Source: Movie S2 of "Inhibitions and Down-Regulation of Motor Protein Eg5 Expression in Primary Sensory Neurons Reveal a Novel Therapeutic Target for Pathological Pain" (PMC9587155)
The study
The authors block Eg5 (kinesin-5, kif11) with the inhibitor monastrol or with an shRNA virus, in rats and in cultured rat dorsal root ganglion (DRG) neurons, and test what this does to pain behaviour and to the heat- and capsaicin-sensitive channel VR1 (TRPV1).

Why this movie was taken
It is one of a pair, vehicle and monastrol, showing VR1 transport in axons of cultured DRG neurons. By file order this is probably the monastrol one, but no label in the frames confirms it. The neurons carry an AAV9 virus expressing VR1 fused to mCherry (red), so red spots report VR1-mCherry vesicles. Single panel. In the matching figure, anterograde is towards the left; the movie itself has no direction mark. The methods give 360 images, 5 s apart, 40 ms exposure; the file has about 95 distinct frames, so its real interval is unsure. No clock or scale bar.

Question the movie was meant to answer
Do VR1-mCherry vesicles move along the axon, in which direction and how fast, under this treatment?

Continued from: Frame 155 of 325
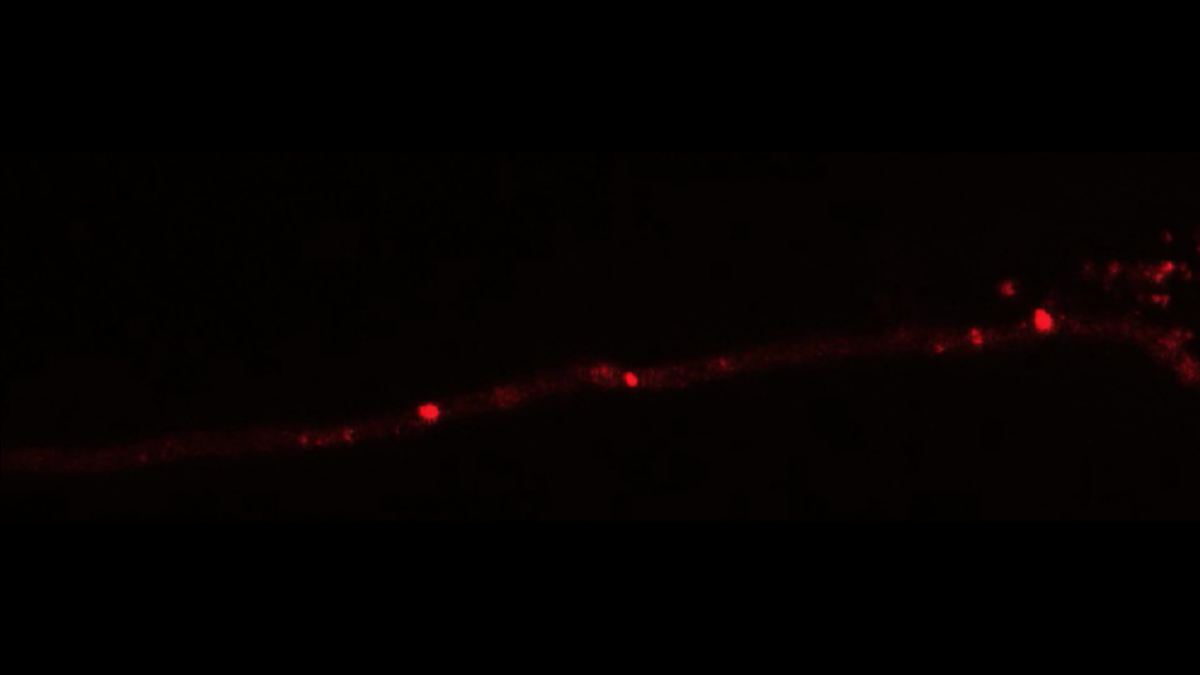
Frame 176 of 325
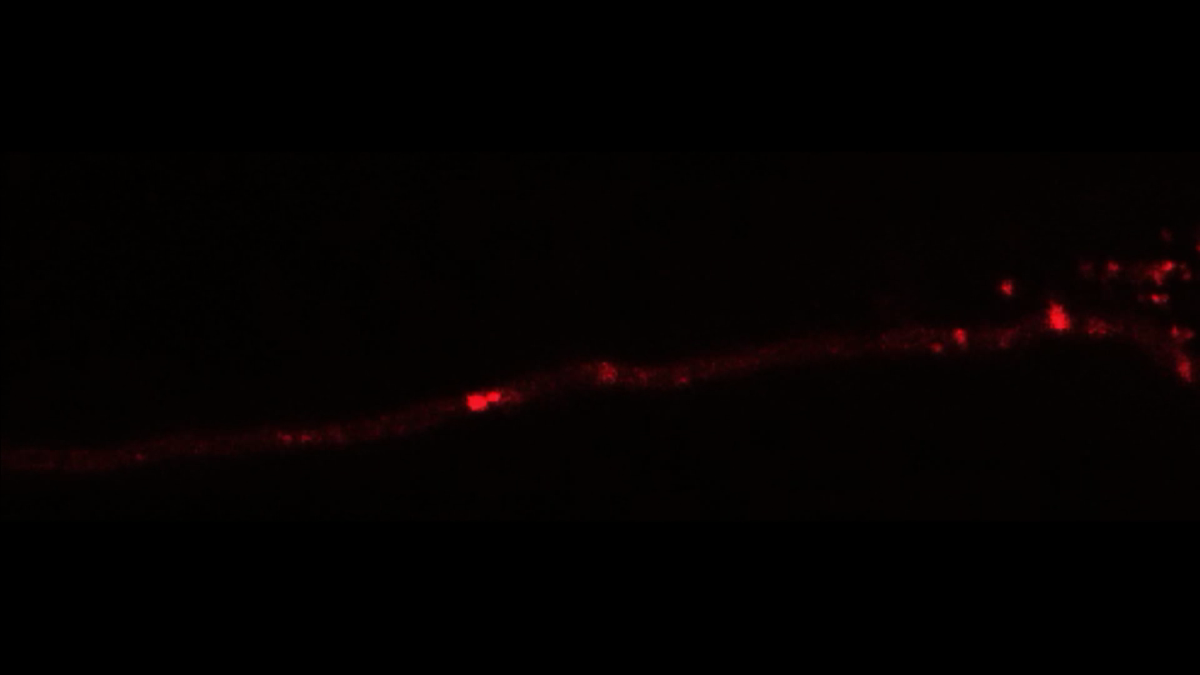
The axon is bringing two VR1 carriers together head-on. A sharp VR1-mCherry spot now touches the large carrier on its crowded-end side, while the spot beside the central cluster is gone. The simplest reading is that the vesicle did not dock but passed the cluster, in a fourth inferred outward run, probably kinesin-driven if this is anterograde. The large carrier meanwhile went about two body-widths the opposite way. Contact could mean side-by-side passing on different microtubules, a collision or the start of fusion; a fragment shed by the large carrier is less likely, given the vanished spot.

Smaller puncta also fit outward travel: the dots left behind by the large carrier and one of the pair nearer the crowded end lie farther out. The bright counterpart has elongated and advanced less than a body-width along the main shaft, weakening the side-branch idea. Outward and inward traffic both persist, but the single jump still hides speed.

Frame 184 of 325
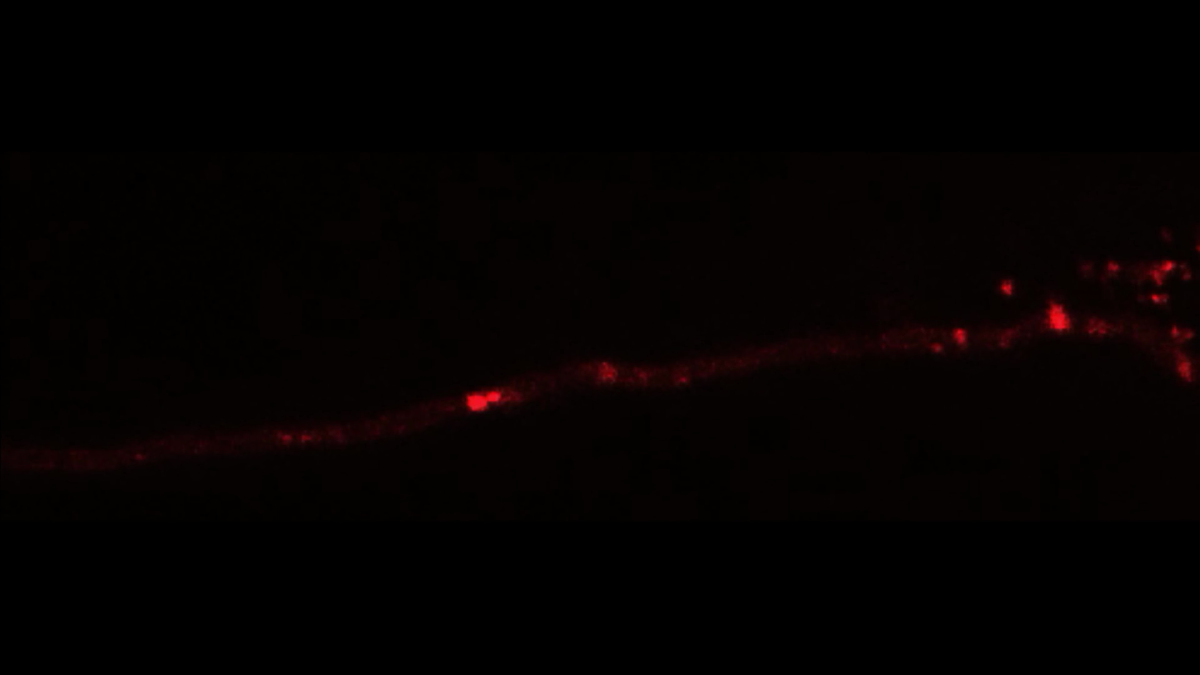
The axon shows no resolvable VR1 transport over this interval. The large carrier and the sharp VR1-mCherry spot touching it keep the same contact and the same outlines, and the bright counterpart, the central cluster, the outward-lying dots and the puncta at the crowded end all hold their places. The shaft's faint speckle is also essentially unchanged, so this again looks like one exposure repeated, not kinesin and dynein cargo stalling together.

The unchanged contact therefore does not show that the two carriers have tethered or begun to fuse. If they are only passing on separate microtubules, the next new exposure should find the small vesicle beyond the large carrier, away from the crowded end; if they have joined, one merged body should move as a unit. Nothing here bears on monastrol.

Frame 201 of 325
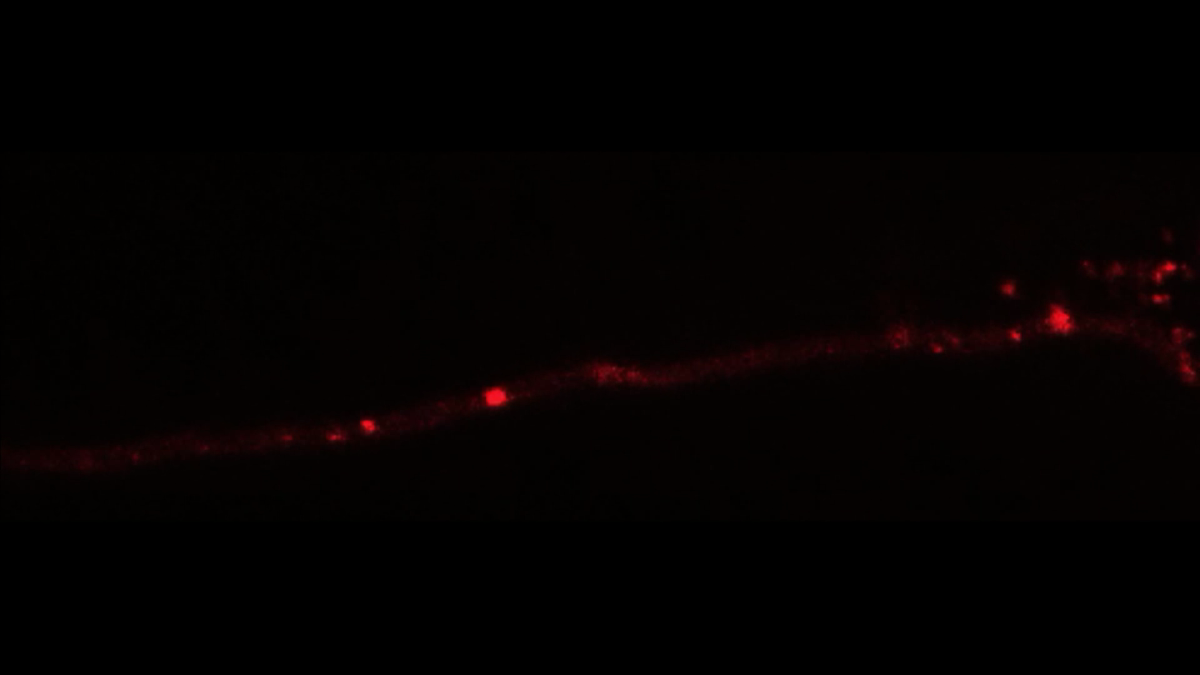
The axon's two opposing VR1 carriers have passed each other, as expected if they were travelling on separate microtubules. A sharp VR1-mCherry vesicle now lies about six body-widths beyond the large carrier, away from the crowded end. The large carrier is again a single round body and has advanced about one body-width toward that end. Fusion is therefore unlikely, although a brief exchange of membrane or channel cannot be excluded. The vesicle's fifth inferred outward run favours sustained kinesin transport, if this is anterograde, past cargo probably hauled by dynein.

Near the crowded end, the brighter spot of the pair is gone, and a diffuse patch with nearly the same total signal lies about three body-widths farther out, so it probably moved outward and lost focus or spread. A compact spot has also appeared just outward of the bright counterpart, while a patch on the counterpart's crowded-end side has vanished. That cargo may have come past the counterpart, though a faint patch already near the new spot could simply have sharpened. The bright counterpart has not advanced, while the central cluster has spread along the shaft and may have taken in the nearby punctum. Two-way traffic persists, but the passing itself fell within one jump, so its speed is unknown.

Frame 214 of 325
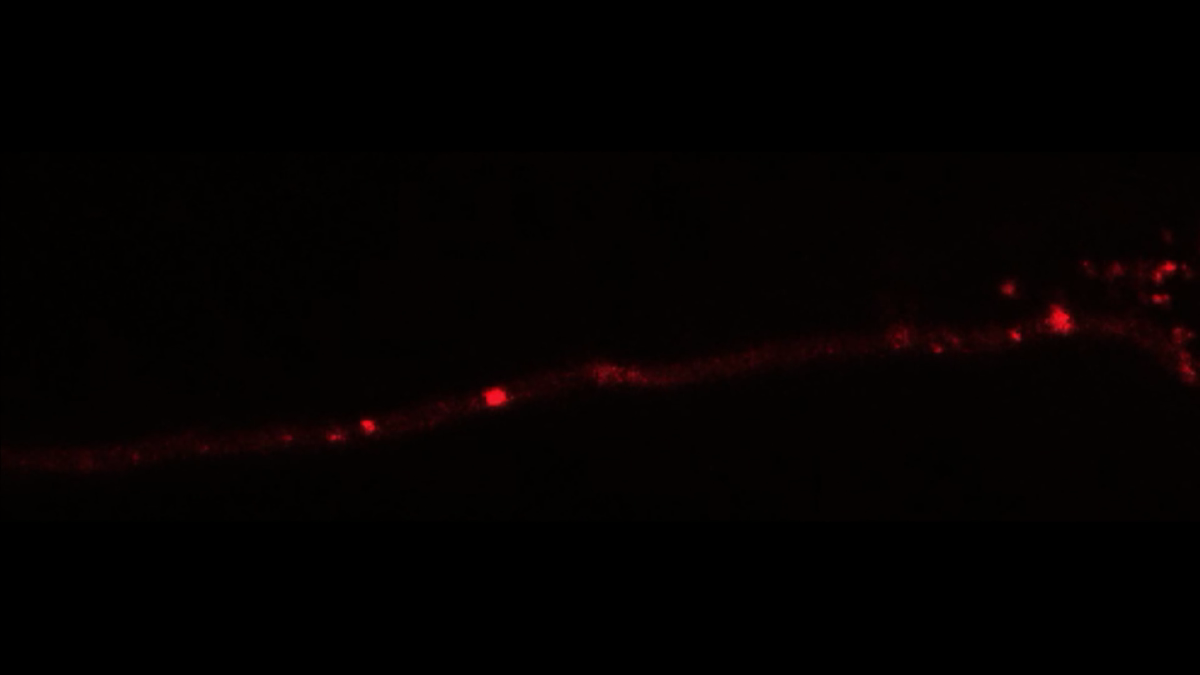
The axon shows no resolvable VR1 transport over this interval. The sharp VR1-mCherry vesicle stays about six body-widths beyond the large carrier it has just passed, next to the small dots farther out. The large carrier, the bright counterpart, the spread central cluster and the puncta at the crowded end all keep their places and outlines. The faint speckle in the shaft is unchanged too, so this is again probably one exposure repeated rather than kinesin and dynein cargo stalling together, and it says nothing about monastrol.

The separation of the two carriers therefore cannot yet be called complete or permanent. If the vesicle is still being driven outward, a new exposure should find it level with or past those dots. If it stays beside them while the large carrier moves on, a real pause, perhaps where cargo tends to collect, would become more likely.

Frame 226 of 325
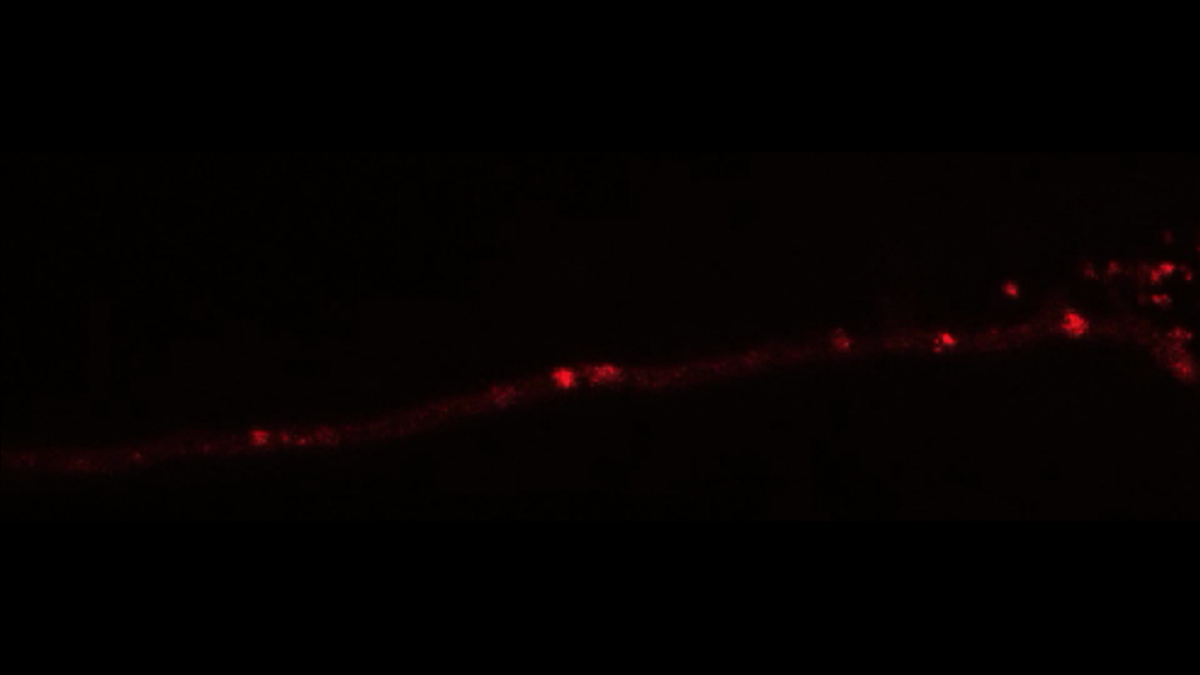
The axon is still carrying VR1 outward and inward at once, so the sharp vesicle was not paused beside the outer dots. A similar, dimmer VR1-mCherry spot now lies just past them, a little over five body-widths farther from the crowded end. This sixth inferred outward run meets the earlier prediction and fits kinesin, if anterograde. The large carrier has gone about three and a half body-widths the other way, probably on dynein, and now almost touches the central cluster.

A faint patch lies where the large carrier was. A patch of the same strength stood there through the earlier intervals before the carrier arrived, so this is most likely stationary membrane that the carrier's brightness had hidden, not material it shed. Toward the crowded end, the bright counterpart has advanced a little over half a body-width. The compact spot and the diffuse patch outward of it have each shifted about three body-widths farther out, keeping their order, which favours outward travel for this group. A small spot already sitting there could have brightened instead of the compact spot arriving. Monastrol, if present, has not abolished either direction.

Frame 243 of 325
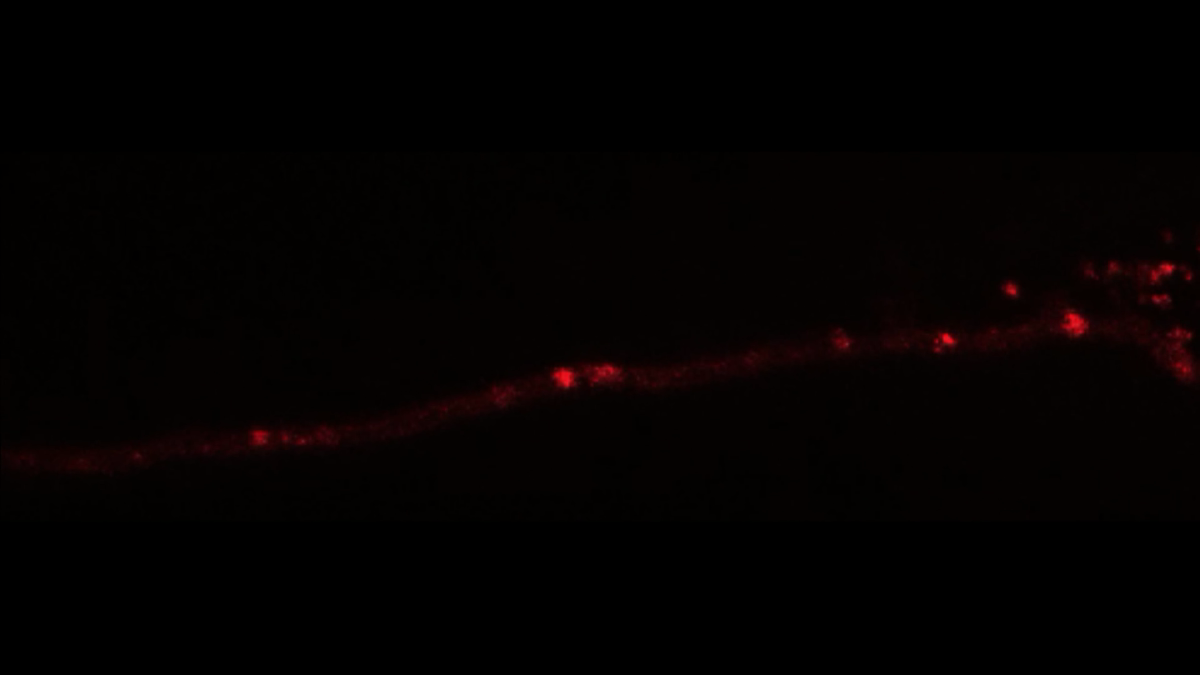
The axon shows no resolvable VR1 transport over this interval. The sharp VR1-mCherry vesicle stays just past the outer dots, the large carrier stays beside the central cluster with the same narrow gap, and the bright counterpart and the puncta at the crowded end do not move. The faint shaft speckle also holds its pattern, so this is again probably one exposure repeated, and it says nothing about monastrol.

The near-contact between the large carrier and the central cluster therefore cannot be read as docking. The sharp vesicle appeared to get past this cluster, so the axon there is probably not blocked to small cargo, but a carrier this large may be more easily obstructed. If dynein is still pulling it, a new exposure should find it within or beyond the cluster, toward the crowded end. If it stays at the edge while other cargo moves, crowding or tethering becomes more likely.

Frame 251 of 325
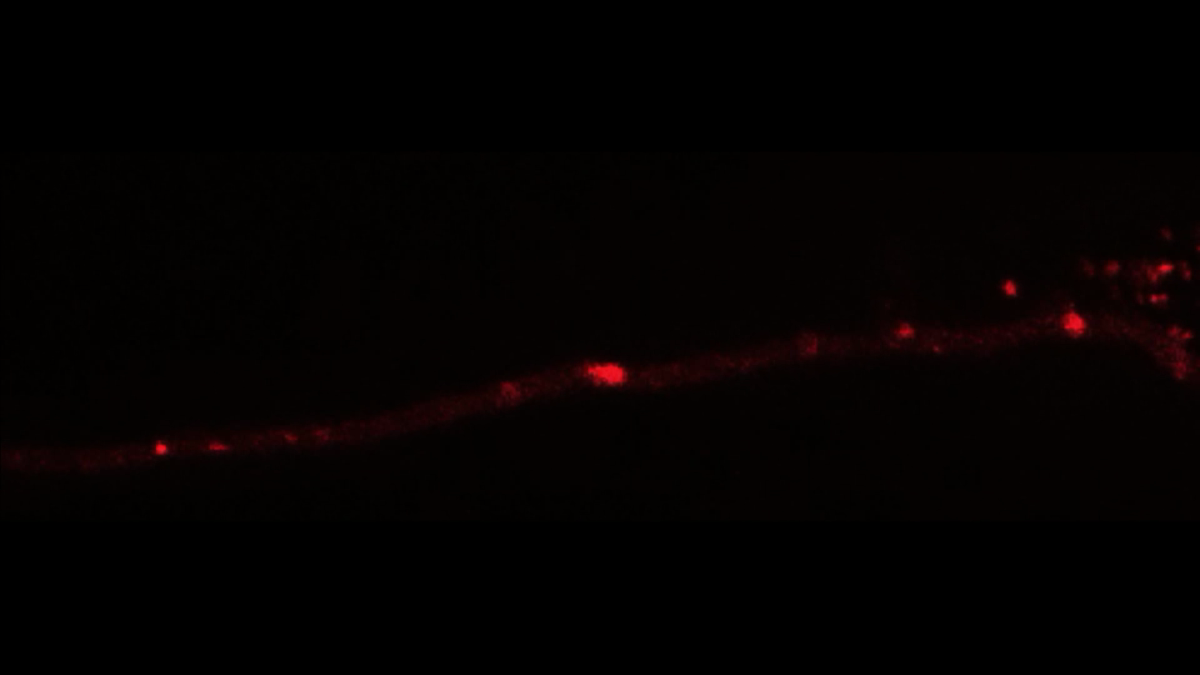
The axon has pulled its large VR1 carrier into the central cluster, so the narrow gap seen before was not a stopping point. The carrier has gone a little over two body-widths toward the crowded end, and the two now form one bright, elongated VR1-mCherry body, brightest on its crowded-end side. This fits continued inward pulling, probably by dynein, but overlap, tethering and fusion look alike here. Passage would leave the cluster behind; a stall would keep them together.

Outward traffic also continues. A sharp vesicle now lies about five body-widths farther out, fitting a seventh inferred run, probably on kinesin if anterograde, with a streaked spot behind it that may be one of the outer dots on the move. Near the crowded end, the compact spot and diffuse patch have both shifted outward, by about two and one and a half body-widths, supporting outward travel over simple brightening, while a small companion stayed behind. The bright counterpart has not advanced, so cargo moves independently.

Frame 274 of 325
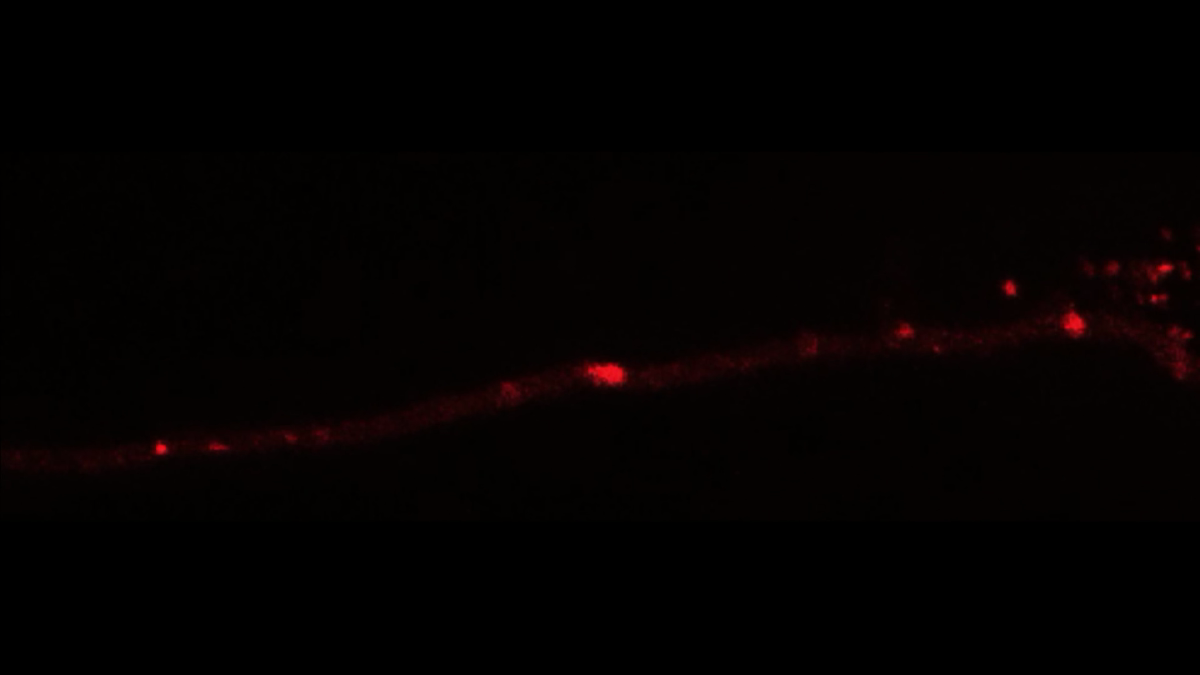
The axon shows no resolvable VR1 transport over this interval. The large carrier and the central cluster remain one elongated VR1-mCherry body with the same outline, the sharp vesicle and the streaked spot behind it keep their spacing, and the bright counterpart and the puncta at the crowded end stay in place. The faint shaft speckle is unchanged too, so this is again probably one exposure repeated, not kinesin and dynein cargo stalling together, and it says nothing about monastrol.

The persistence of the joined body is therefore not evidence that the carrier has been trapped, tethered or fused. The streaked spot is equally unresolved: its elongated shape could come from movement during an exposure, but a tubular carrier or two close vesicles would look the same, and its unchanged shape in a repeated image cannot separate them.

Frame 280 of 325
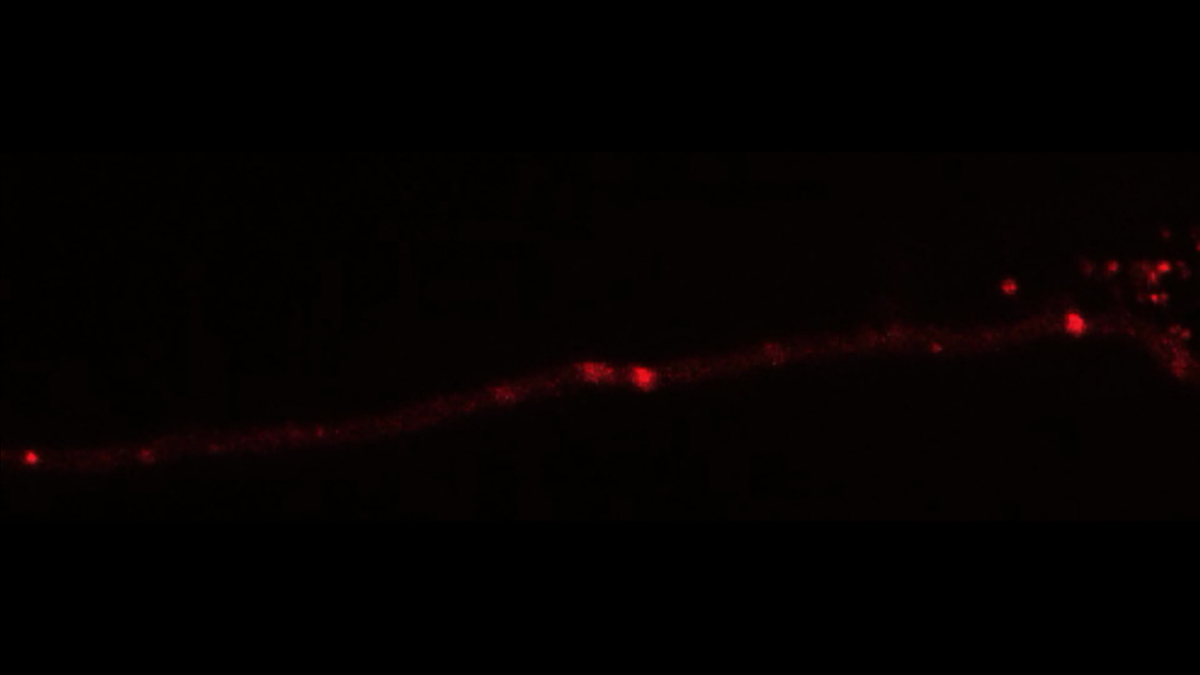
The axon has pulled its large VR1 carrier through the central cluster, which settles the earlier question in favour of passage. A compact VR1-mCherry body now lies on the crowded-end side, about one and a half body-widths further along, and the broad, dimmer cluster is left behind. Stable fusion or trapping is therefore unlikely. The two could have exchanged some membrane or channel, since the cluster is now somewhat brighter than in earlier intervals, though focus could also do this. The cluster seems to be slow or anchored cargo that leaves the microtubules usable, even for a large carrier probably hauled by dynein.

Outward traffic persists. The sharp vesicle now lies between six and seven body-widths farther out, fitting an eighth inferred run, probably on kinesin if anterograde. A dimmer spot well behind it may be the streaked carrier, also moved outward, or the faint punctum that has long sat at about that place. Near the crowded end, the compact spot has vanished while its small companion and the bright counterpart have stayed; it may have dispersed, left focus or merged with the outward patch, which has itself shifted farther out. The single jump again hides speed.

